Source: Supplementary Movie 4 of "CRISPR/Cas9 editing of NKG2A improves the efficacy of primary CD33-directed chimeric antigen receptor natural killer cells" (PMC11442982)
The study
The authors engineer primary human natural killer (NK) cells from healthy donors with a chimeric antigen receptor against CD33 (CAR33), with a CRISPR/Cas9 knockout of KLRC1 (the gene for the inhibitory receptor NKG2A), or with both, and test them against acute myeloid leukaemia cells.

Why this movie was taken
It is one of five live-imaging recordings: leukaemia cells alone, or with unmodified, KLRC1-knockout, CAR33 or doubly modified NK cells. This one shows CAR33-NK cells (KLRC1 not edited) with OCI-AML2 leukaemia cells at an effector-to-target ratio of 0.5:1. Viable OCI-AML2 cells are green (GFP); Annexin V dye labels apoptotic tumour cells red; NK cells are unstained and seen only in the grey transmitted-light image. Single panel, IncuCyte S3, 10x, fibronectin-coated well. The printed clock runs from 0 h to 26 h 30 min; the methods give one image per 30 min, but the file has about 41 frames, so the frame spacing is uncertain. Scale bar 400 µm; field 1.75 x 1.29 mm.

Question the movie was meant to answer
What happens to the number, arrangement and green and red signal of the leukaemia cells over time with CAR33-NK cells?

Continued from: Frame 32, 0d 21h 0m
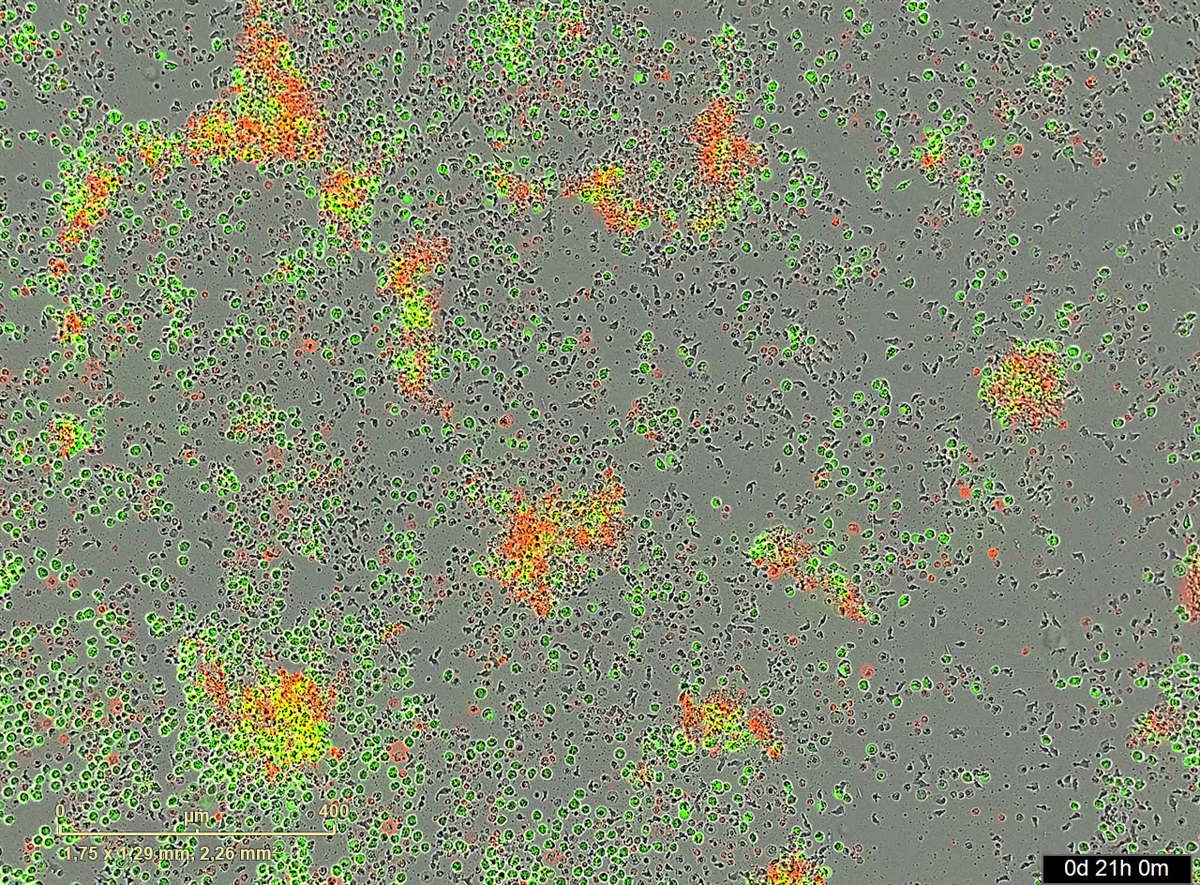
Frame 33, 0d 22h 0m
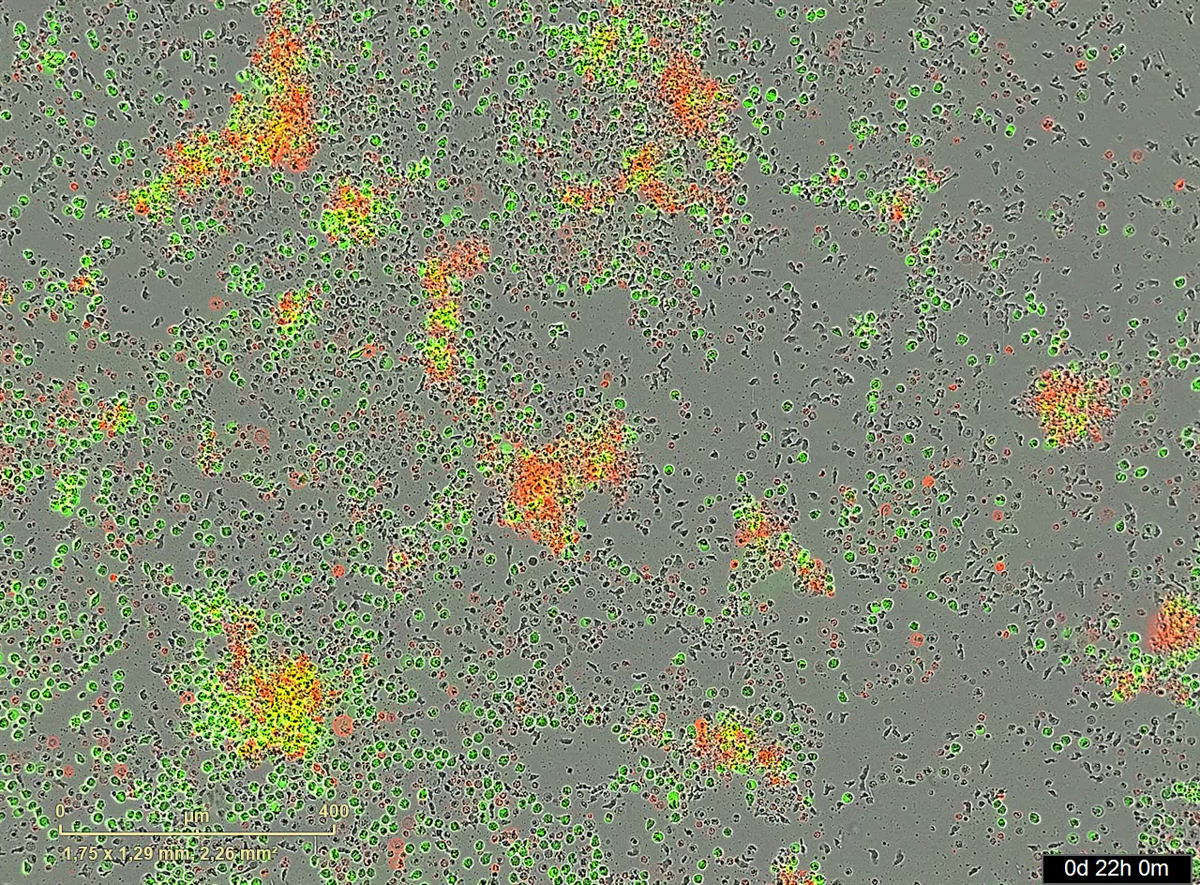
The shared bodies are drawing together again rather than dissolving, probably through CAR33-NK cells pulling on adherent leukaemia. The corner aggregate's outer chain shortens and folds into an oblique band. The upper cluster and diagonal strand close from roughly 175 to 130 µm, and a GFP-rich patch approaches the same cluster from about 340 to 150 µm, so living leukaemia is being brought to bodies that already hold many dying cells. The mixed column and core also close, from about 375 to 295 µm, with a loose bed of cells again between them. The GFP-rich mass hardly moves, so a uniform field shift cannot explain these approaches, although local flow might.

The core still keeps its arm and strong Annexin V, so its looser look at 21 h did not lead to break-up. GFP-poor round cells remain common between bodies, but recruitment explains much of the new bare substrate beside the column. The living sheet around the GFP-rich mass persists, leaving clearance incomplete.

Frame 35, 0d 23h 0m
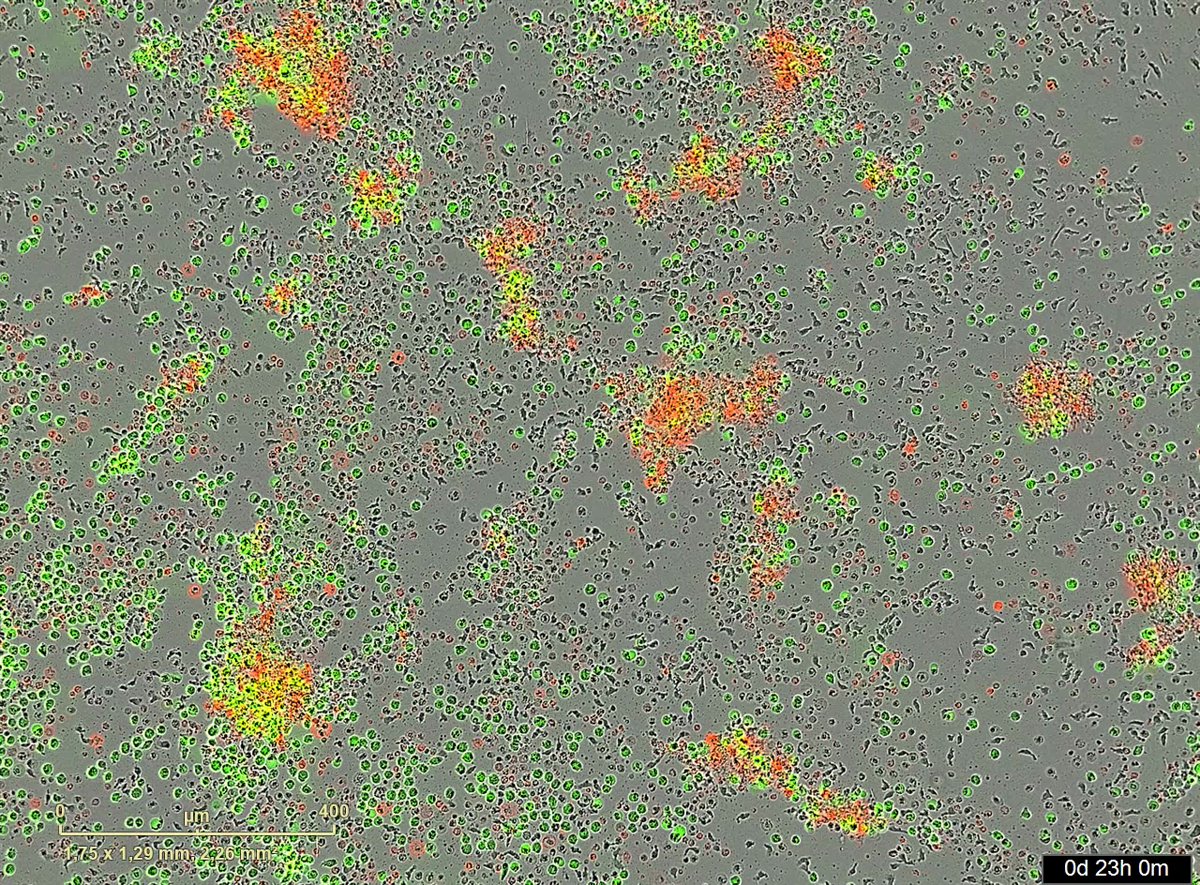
The shared bodies are swapping contacts again, so the drawing-together at 22 h was largely temporary. By 22.5 h the corner aggregate strings out and joins the mixed cluster beside it, then detaches by 23 h and rounds up. The upper cluster and diagonal strand, still linked by loose cells, part from roughly 130 to 200 µm. Meanwhile the core and its arm travel about 200 µm as one cohesive body toward a small strand, and two lower clusters close from about 200 to 155 µm into one chain. The GFP-rich mass barely shifts, which argues against a uniform field shift; NK cells pulling on adherent leukaemia or local flow could move these bodies.

The core's arm now looks richer in Annexin V and poorer in GFP, suggesting continued local death, though restacking could mimic it. The GFP-rich mass tightens and its signal begins to tilt toward Annexin V after some ten hours nearly unchanged, perhaps as death starts among cells that had survived there. The living sheet beside it persists and free GFP-positive cells hold near 810, so clearance remains patchy after 23 h.

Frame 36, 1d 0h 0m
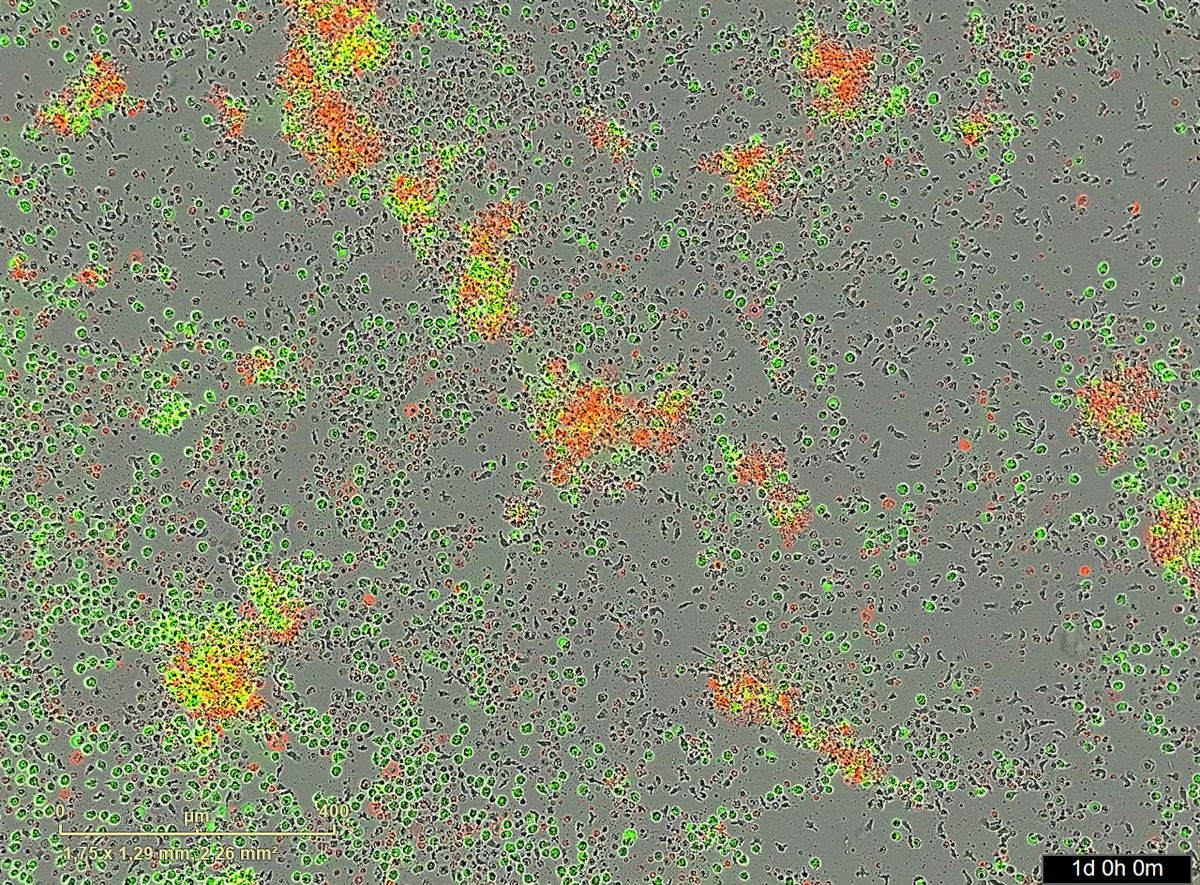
The shared bodies are lining up again. The corner aggregate lengthens toward the mixed cluster below it, narrowing the gap to a few cell diameters. That cluster and the column close from roughly 235 to 150 µm, and the column and core from about 300 to 260 µm. The core meanwhile pulls away from the small strand it approached at 23 h. Because the core, the far-side cluster and the lower chain each move about 100 µm in different directions, NK cells pulling on weakly bonded leukaemia, or local flow, fit better than a field shift.

Bonds within bodies last longer: the core keeps its arm, the lower chain stays linked, and the GFP-rich mass gathers its loose strand into a compact lobe while its signal shifts further toward Annexin V, so death is probably reaching it late rather than sparing it.

The core's arm shows clear GFP again, so its GFP-poor look at 23 h was probably restacking or is now masked by newly recruited living cells. Living leukaemia still forms a sheet beside the GFP-rich mass, but free GFP-positive cells number about 760, roughly half of the 12 h count, so clearance over the day is substantial though regional.

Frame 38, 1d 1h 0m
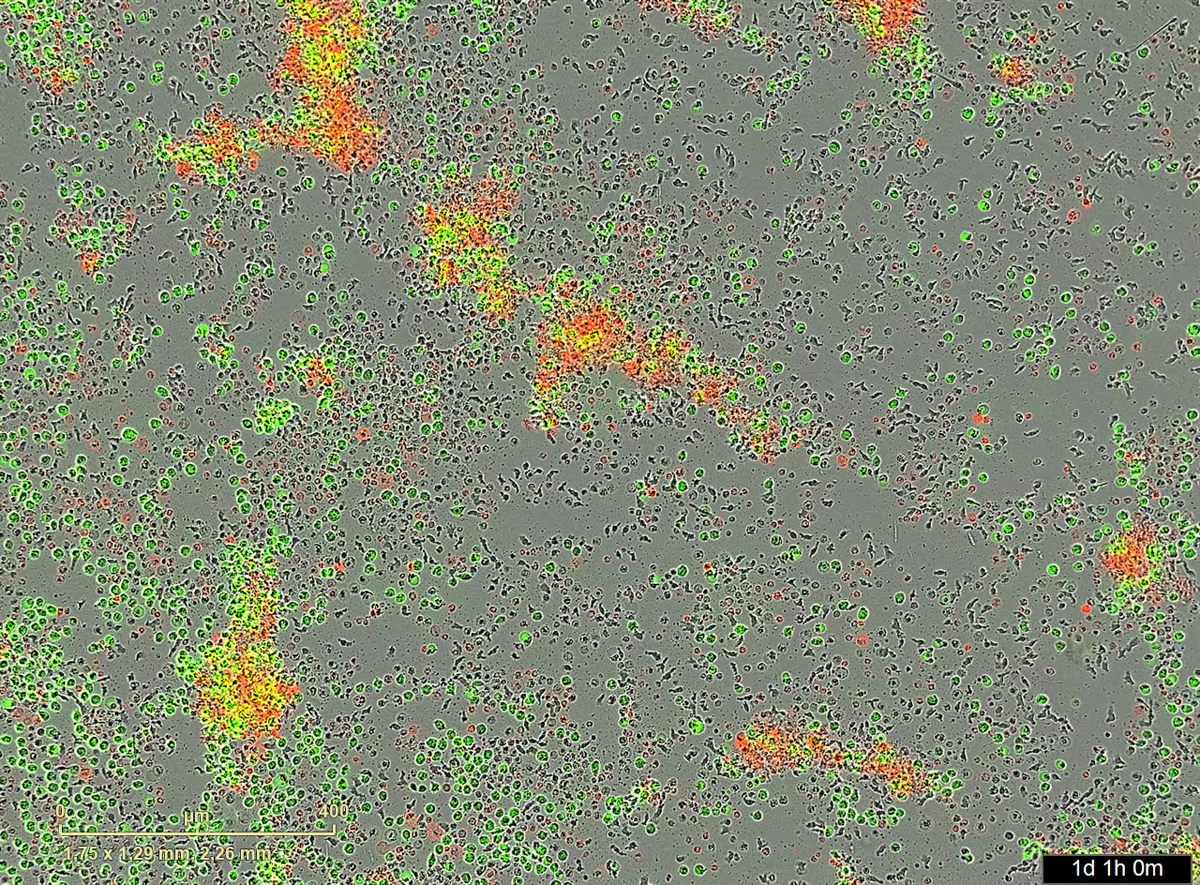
The shared bodies are relinking along one line while exchanging partners. By 24.5 h the corner aggregate, mixed cluster and column form a continuous chain. By 25 h the column has broken from the corner aggregate but kept the mixed cluster, while its lower end meets the Annexin V-rich core. The core has moved about 120 µm toward it, and its arm now runs into the small strand it had been leaving. A separate mixed clump moves about 200 µm and bridges to the corner aggregate.

NK cells pulling on adherent leukaemia could do this, but isolated corpses, which cannot crawl, also drift up to about 80 µm in differing directions, so local flow probably helps.

The core keeps both signals. The once GFP-rich mass lengthens and retains the larger Annexin V share it has gained since about 22.5 h, so that shift outlasts several reshapings and favours real death there. Its sheet thins on the side facing the core but persists elsewhere. Several mixed bodies drift partly or wholly out of view, so fewer leukaemia cells there is not evidence of killing.

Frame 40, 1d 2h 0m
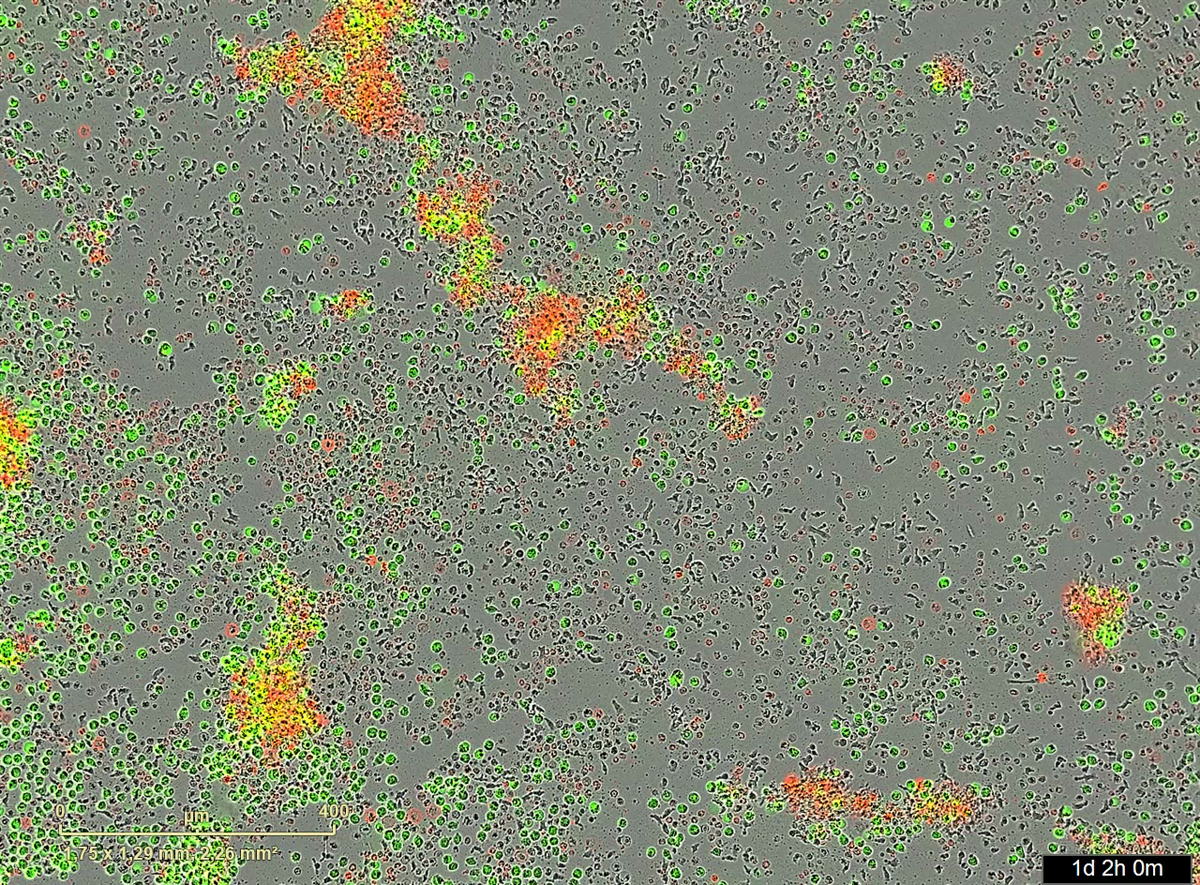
The shared bodies are relinking and exchanging partners, with no sudden loss of living leukaemia. The corner aggregate and column, still apart at 25.5 h, are joined by 26 h through a bridge of mostly GFP-positive cells. The column and Annexin V-rich core stay in contact as they close from about 210 to 175 µm, so one chain again spans all three. The core's arm thins into separate clumps. Nearby, a GFP-rich clump joins a small mixed cluster but keeps its GFP, so living leukaemia has reached dying cells without dying visibly.

The far-side cluster moves about 110 µm and tightens. An apparently detached corpse beside it follows almost the same path, while another elsewhere shifts only about 25 µm. Local flow therefore probably carries whole bodies, leaving NK pulling and cell adhesion to explain contraction and joining.

The once GFP-rich mass shortens and stays mixed, holding its raised Annexin V share without a further rise, and GFP-positive sheets persist amid many presumed NK cells. Killing remains incomplete at 26 h; other bodies entering and leaving view make cell loss hard to judge over a single hour.

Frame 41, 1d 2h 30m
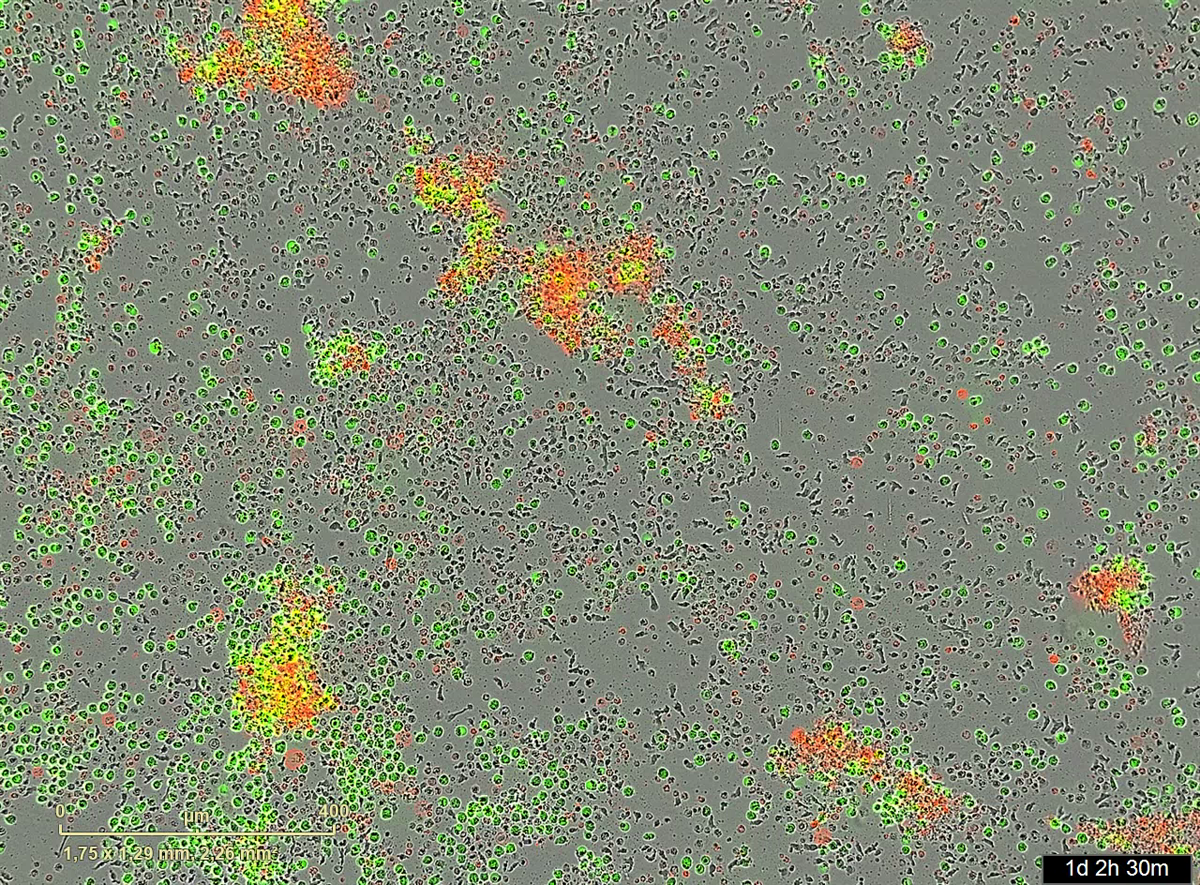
The leukaemia and CAR33-NK cells end the recording still exchanging bonds. The GFP-rich bridge spanning the line at 26 h gives way as the corner aggregate moves about 100 µm off, leaving the bridge's cells with the column, which stays joined to the core. So that link was weak, whereas the column-core contact has now lasted since 25 h. Below them, two small mixed clusters, previously about 150 µm apart, have apparently merged into one that stays GFP-rich around an Annexin V-positive centre. NK pulling, cell adhesion and local flow all remain possible.

The once GFP-rich mass keeps the higher Annexin V share it gained between about 22.5 and 25 h, with no clear change in this half hour. A bright mixed body at the edge has left view, so its lost signal is not clearance.

At 26.5 h about 720 free GFP-positive cells remain, roughly half of those at 12 h, most densely in sheets beside many presumed NK cells. CAR33-NK cells have gathered and reduced the leukaemia, but control remains partial. The companion wells with KLRC1-edited cells end with far fewer leukaemia cells, but they also start with more unlabelled, presumed NK cells, so NKG2A's share stays uncertain.

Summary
CAR33-NK cells search the fibronectin surface, bind CD33-bearing leukaemia and should kill through perforin and granzymes. Dying targets then lose GFP and expose phosphatidylserine to Annexin V. At 0 h, GFP-positive leukaemia is dispersed among crawling, presumed NK cells, with few Annexin V-positive cells. Small mixed foci appear by about 1.5 h and become large aggregates by 7–12 h. From 12 h these bodies contract, join, break and exchange partners. NK pulling and cell adhesion probably drive this, with local flow carrying some bodies. Unmodified NK cells gather the leukaemia too, so clustering does not need the CAR.

Free GFP-positive cells peak near 2,000 at 3–4.5 h, thin clearly from 10–11 h, halve by 18.5 h and end near 720. Bodies stop spreading after about 12 h, so recruitment alone is unlikely to explain the later loss; killing probably contributes. Death is uneven in time: the central core turns Annexin V-rich between 12 and 15 h, the corner aggregate from about 18.5 h, and the mass within the living sheet only from about 22.5 h. Substantial leukaemia survives.

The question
Largely answered for this field. Leukaemia changes from dispersed cells (0 h) to mixed aggregates (12 h), then to fewer, separate bodies and chains (16.5–26.5 h). Free GFP-positive cells first rise slightly, then fall by about 60% from their peak; outside the persistent sheet the loss from 12 h exceeds half, while the sheet loses about a quarter. Annexin V area rises from about 2% of the field to a plateau near 8% at 11–13.5 h, then slips to about 6%, as corpses fade, break up or leave view; within bodies its share relative to GFP keeps rising. Total cell number remains uncertain because cells stack and cross the field edge.

In the companion wells, free GFP-positive cells roughly double without NK cells and grow by about 40% with unmodified NK cells, which start at a similar density to the CAR33-NK cells. That supports a CAR33 contribution, with one field per condition. Both KLRC1-edited wells are cleared much further, but start with about 1.6 times as much unlabelled, presumed NK-cell area, so these fields do not isolate NKG2A's effect.

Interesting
1. Neighbouring bodies die on different schedules: the core shifts to Annexin V by 15 h, whereas the mass beside a living sheet holds its GFP until about 22.5 h and then shifts too. Local NK number, HLA-E or CD33 could set the delay. The difference is clear, its cause unknown. Label NK cells, stain HLA-E and CD33 in place, and add NKG2A blockade.

2. Links between bodies often break within half an hour, while the core stays cohesive for hours. Weak links could let NK cells change targets, while cohesive cores could trap them among corpses. I am confident about the remodelling but not its function. Track labelled NK cells each minute, block LFA-1/ICAM-1, and use beads to measure flow.

3. Round, GFP-poor cells with little Annexin V accumulate between bodies, plainly by 20–26.5 h. They are not evident in the leukaemia-alone well, which argues against spontaneous GFP loss; they could be leukaemia leaking GFP after NK attack, or rounded or dividing NK cells. Their presence is fairly certain, their identity is not. Use a second leukaemia label, an NK dye-dilution label and a membrane-integrity dye; regrow sorted cells to test survival.

